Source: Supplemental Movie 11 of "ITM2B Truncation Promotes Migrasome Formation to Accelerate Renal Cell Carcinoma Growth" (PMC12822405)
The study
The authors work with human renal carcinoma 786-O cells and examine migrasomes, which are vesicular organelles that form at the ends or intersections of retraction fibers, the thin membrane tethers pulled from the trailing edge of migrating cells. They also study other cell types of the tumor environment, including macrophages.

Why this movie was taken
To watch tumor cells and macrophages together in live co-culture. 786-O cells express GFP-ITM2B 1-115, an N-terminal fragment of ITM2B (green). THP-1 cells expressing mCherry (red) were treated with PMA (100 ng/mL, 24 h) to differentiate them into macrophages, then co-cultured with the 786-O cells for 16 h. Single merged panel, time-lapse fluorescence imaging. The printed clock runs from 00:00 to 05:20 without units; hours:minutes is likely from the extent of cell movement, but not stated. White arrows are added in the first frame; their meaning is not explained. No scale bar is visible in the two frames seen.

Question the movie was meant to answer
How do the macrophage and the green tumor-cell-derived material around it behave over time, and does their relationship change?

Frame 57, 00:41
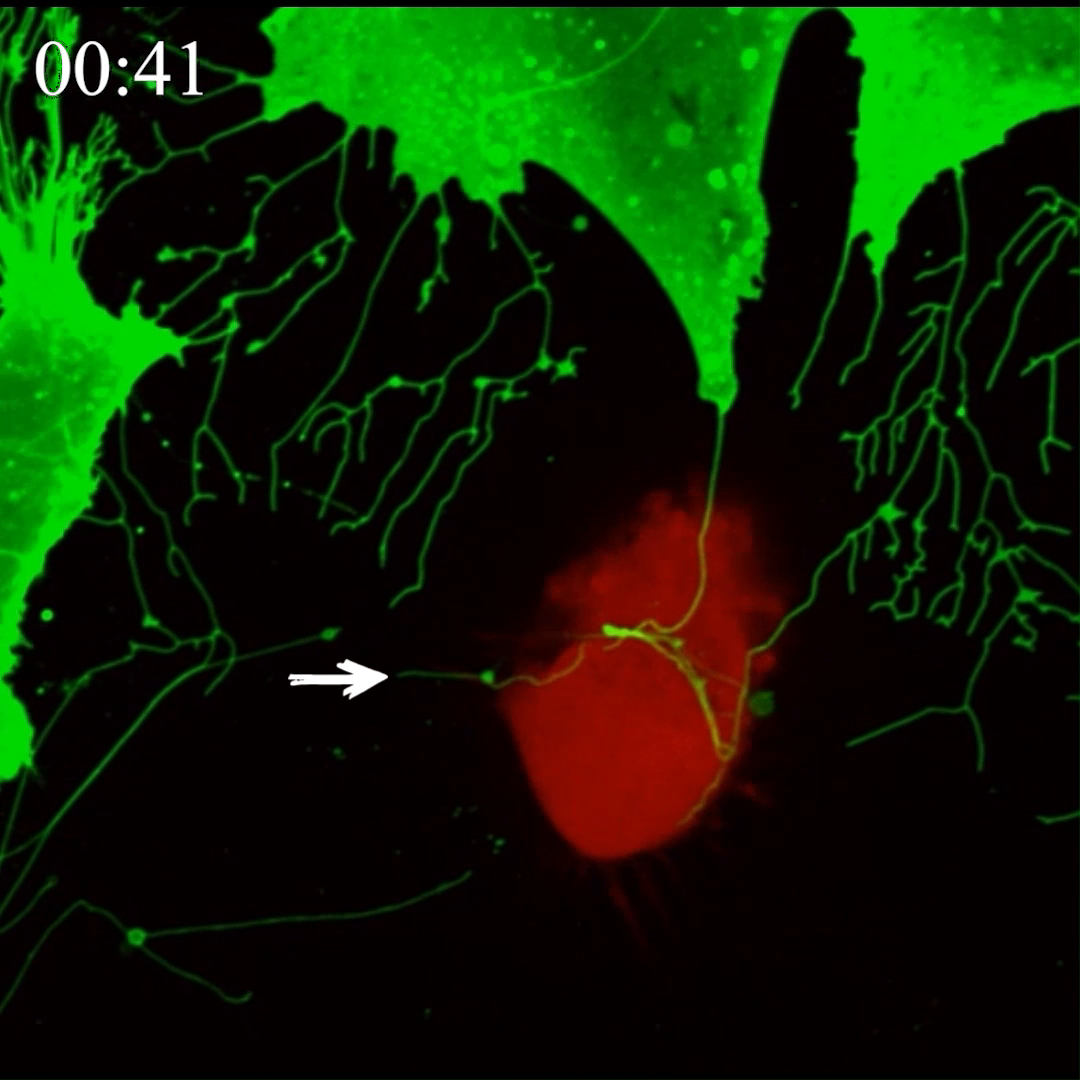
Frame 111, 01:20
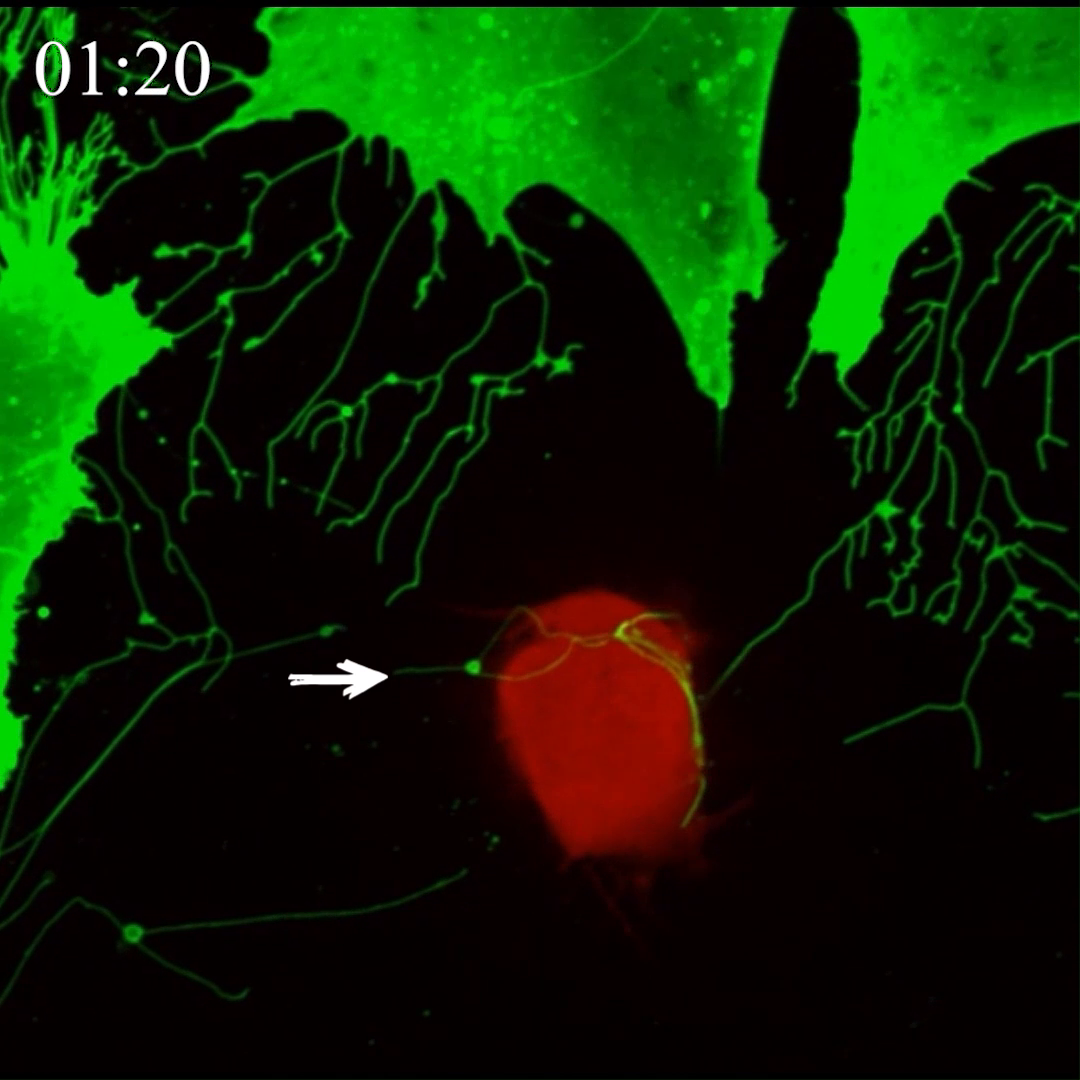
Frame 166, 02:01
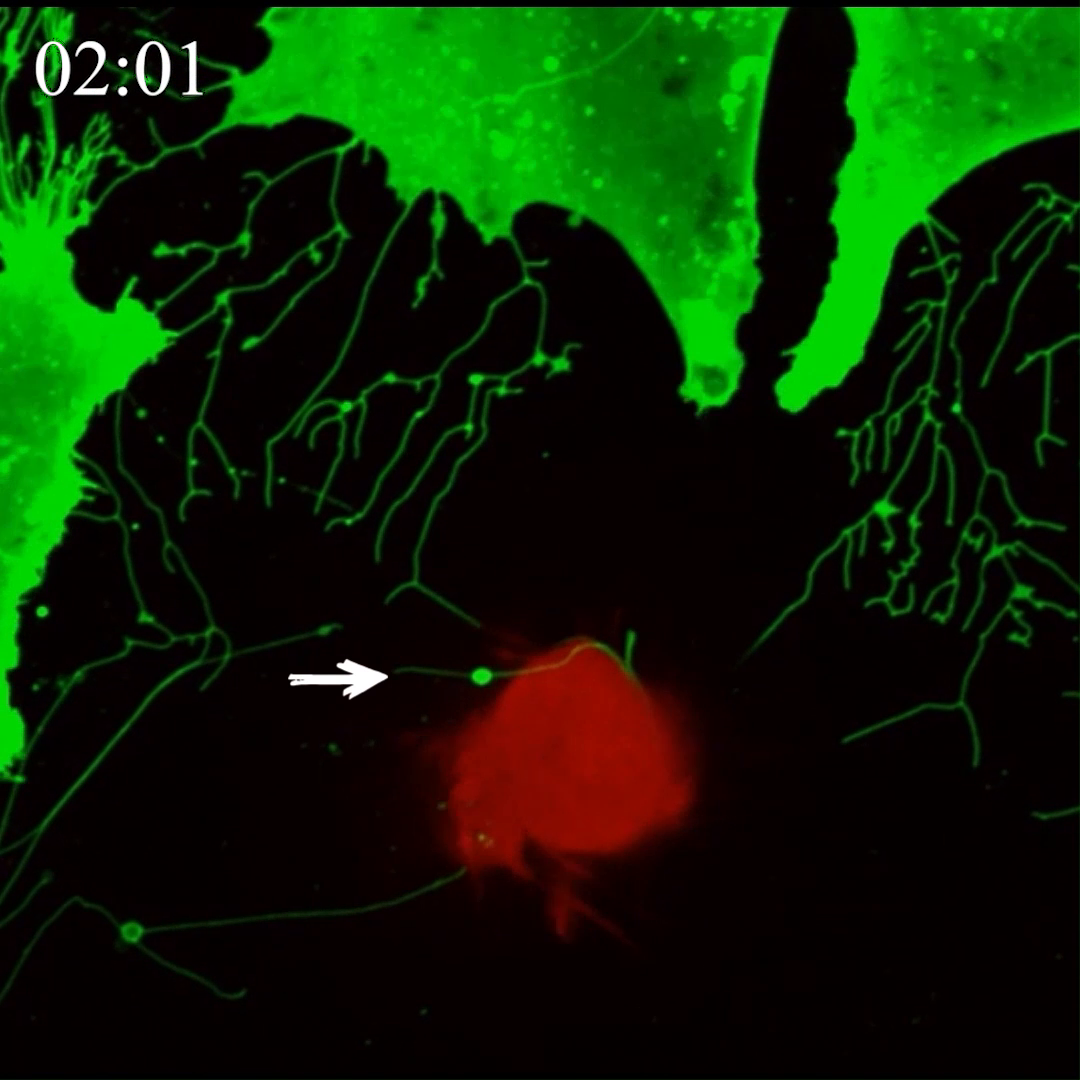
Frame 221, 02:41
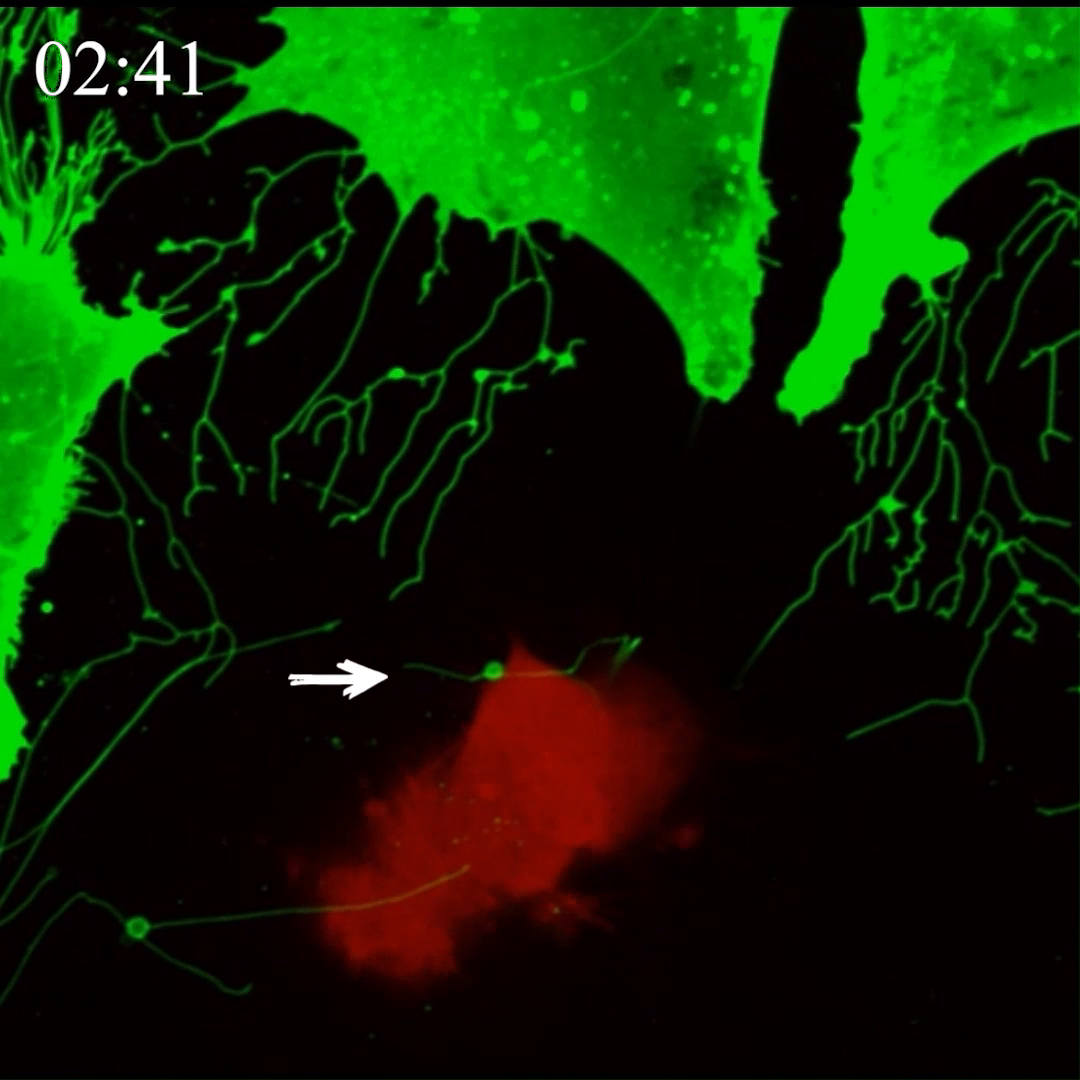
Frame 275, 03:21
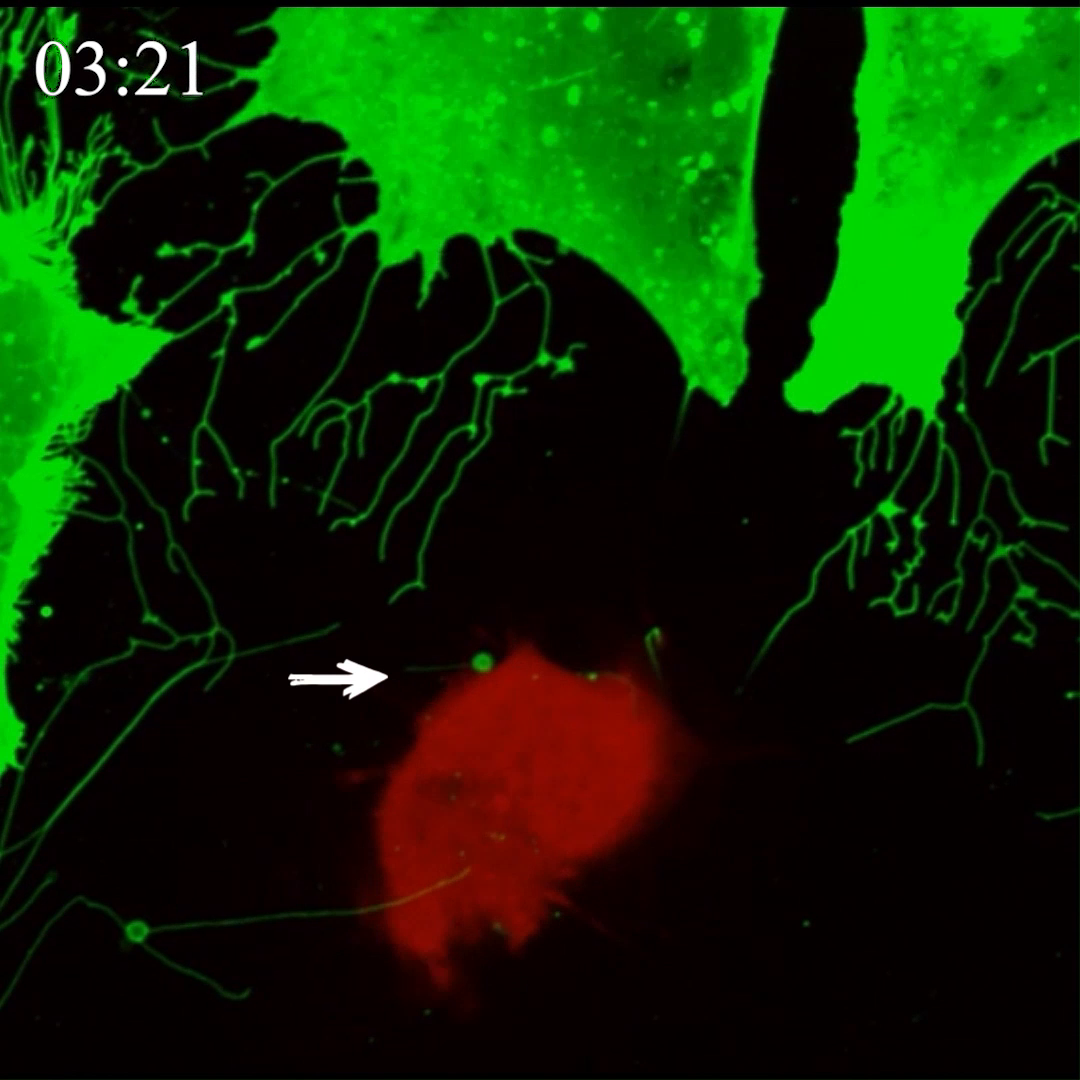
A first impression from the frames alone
A migrasome-like swelling enlarges while the macrophage is reworking its fiber. Seen: the swelling is a small dot at 00:00-01:20, brighter by about 01:49-02:01, and a larger round body by 02:44-03:11, while the loop joining it to the macrophage is lost and the fiber beyond snaps at 02:49-02:50. Inference: slackening or collapse of the fiber could drive membrane into the swelling, so a macrophage might help migrasomes grow as well as remove them. Change of focus could contribute.

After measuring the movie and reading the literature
Migrasome grows on a fiber a macrophage holds
One small knot on a tumor-cell fiber held by a macrophage really does swell about two-and-a-half-fold in width over two hours, but it was nearly full size before the fiber snapped, and similar swellings grow just as much with no macrophage shown, so a role for the macrophage remains untested.

The tests that would settle cause cannot be run here: there are no z-stacks, no tension measurement, no TSPAN4 marker, and only one macrophage-held growing swelling (1 in 1 movie). What follows is one event.

Retraction fibers are thin membrane tubes left by moving cells; migrasomes are swellings on them. The first reader saw a swelling enlarge beside a macrophage and suggested that slack or snapped fiber membrane flows into it.

Seen: the growth is real. A dot at a three-way junction widens from 7 to 17.5 pixels, about 0.6 to 1.5 micrometres. Until frame 165 width and total GFP rise together, which defocus or bleaching cannot produce. In the same field 107 usable untouched objects have a median width ratio of 1.00, and 0 of 20 swelling-like ones widen by 1.3-fold while the target widens 1.88-fold. Later it is a resolved ring.

Seen: the timing differs from the first reading. Growth starts early, stalls while the macrophage drags the junction about 65 pixels, resumes near frame 79, and is 85-90% complete by frames 155-185. The snap at frames 232-233 gives no detectable step (+0.14 px, CI -1.0 to +1.3), and the remaining fiber is straighter rather than slacker when growth resumes. The snap is not the driver. Collapse of the loop could supply membrane, since network GFP falls from 277k to 46k as the swelling gains 34k, but that loss also includes uptake and focus.

Is the macrophage needed? Junction swellings grow about 1.5- to 2.3-fold in Movies 9 and 10 with none present (2 of 2 movies), although in Movie 10 only 2 of 5 measured spots grew. The paper's Figure S4A shows the same construct going from a dot at a junction to a large hollow ball in about 100 minutes; Figures 3F and 3H show further cases. A migrasome in this movie whose fiber end the macrophage covers does not grow. Ordinary growth is therefore the best explanation (about 70%). Against it stands the quiet field around the target, so a contribution from pulling (about 15%; compare junction bulging under tension) or from loop collapse (about 10%) is not excluded.

The source uses this movie and Figure 6B only for uptake. What is left as new is the setting alone. A decisive test would compare held and unheld swellings in many fields, and pull fibers with a bead while imaging a membrane dye and TSPAN4 in z-stacks.

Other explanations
1. MACROPHAGE PULLING RAISES TENSION AND INFLATES THE JUNCTION (about 15%). For: the node is dragged about 65 px by frames 66-73; afterwards the left fiber is straighter (sag about 3 to 1 px) and growth resumes; tension jumps bulge three-way junctions. Against: tension is not measured; the sag change is 2 px; during the pull (frames 30-79) net GFP does not rise (-0.8k per 10 frames); published bulging takes under a second, this takes an hour; the bottom-left migrasome whose fiber end the macrophage covers does not grow (16.0 to 15.5 px).
2. COLLAPSING FIBER FEEDS THE SWELLING (first reader; about 10%). For: over frames 79-165 thresholded network GFP falls from about 277k to 46k while the swelling gains about 34k, so supply would suffice. Against: the loss mixes uptake, focus and fibers leaving the plane; the remaining fiber is straight, not slack, when growth resumes; the final snap gives no step. Snap as driver: contradicted. Loop collapse as supply: untested.
3. FOCUS ONLY (<3% for frames 1-165; a likely contributor after frame 200).
4. PROTEIN LOADING WITHOUT MEMBRANE GROWTH (<3%): would brighten but not form a wider ring.

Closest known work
PMC12822405 (source, opened): Fig. S4A is the nearest match, a GFP-ITM2B1-115 dot at a fiber junction growing into a hollow ball. Same: construct, site, appearance, hour-scale growth. Differs: no macrophage shown.
PMC9950420 (passages read): two-stage growth of fiber swellings to microns with TSPAN4 recruitment, others shrink back; initial growth may be mechanical. Differs: no second cell.
PMC11900186 (passages read): raised tension makes bulges preferentially at three-way junctions, in hypotonic cells and in vesicle tubes. Differs: osmotic/pipette force, sub-second in the vesicle system, no macrophage.
PMC7617726 (review, passages read): mechanics of migrasomes; broken fibers pearl into retractosomes, resembling the beads after the snap in a check.
Abstract openings only: PMC12061288 (osteosarcoma migrasomes acting on macrophages), PMC12365025 (migrasomes expand with fiber rupture), PMC12716991 (target tension and trogocytosis).
LEFT AS NEW: only the setting, one growing migrasome on a fiber gripped by a macrophage. No such report appeared in my searches.

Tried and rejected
First tracker started at a wrong position and was replaced; a check returned no output and was rewritten as a check. A second body on the macrophage's edge (frames 337-393) was first tracked at a wrong place, then correctly: peak rises 72 to 202 but width stays about 14-17 px, more like coming into focus than growth, so not counted. An untouched swelling at (440,377) stays 8-10 px. Control n21 doubled in width by frames 150-190 but lies where a tumor cell arrives (491,240) and was excluded from the late comparison. In Movies 9 and 10 several automatic tracks wandered or lay at the edge, and the fixed-box, fixed-threshold widths of a check are inflated by neighboring fibers and brightness (one box began empty), so only FWHM values for junctions also seen by eye are cited. Movie 10 spots at (284,420), (343,533) and (228,672) shrank or vanished: growth is not universal without a macrophage either.

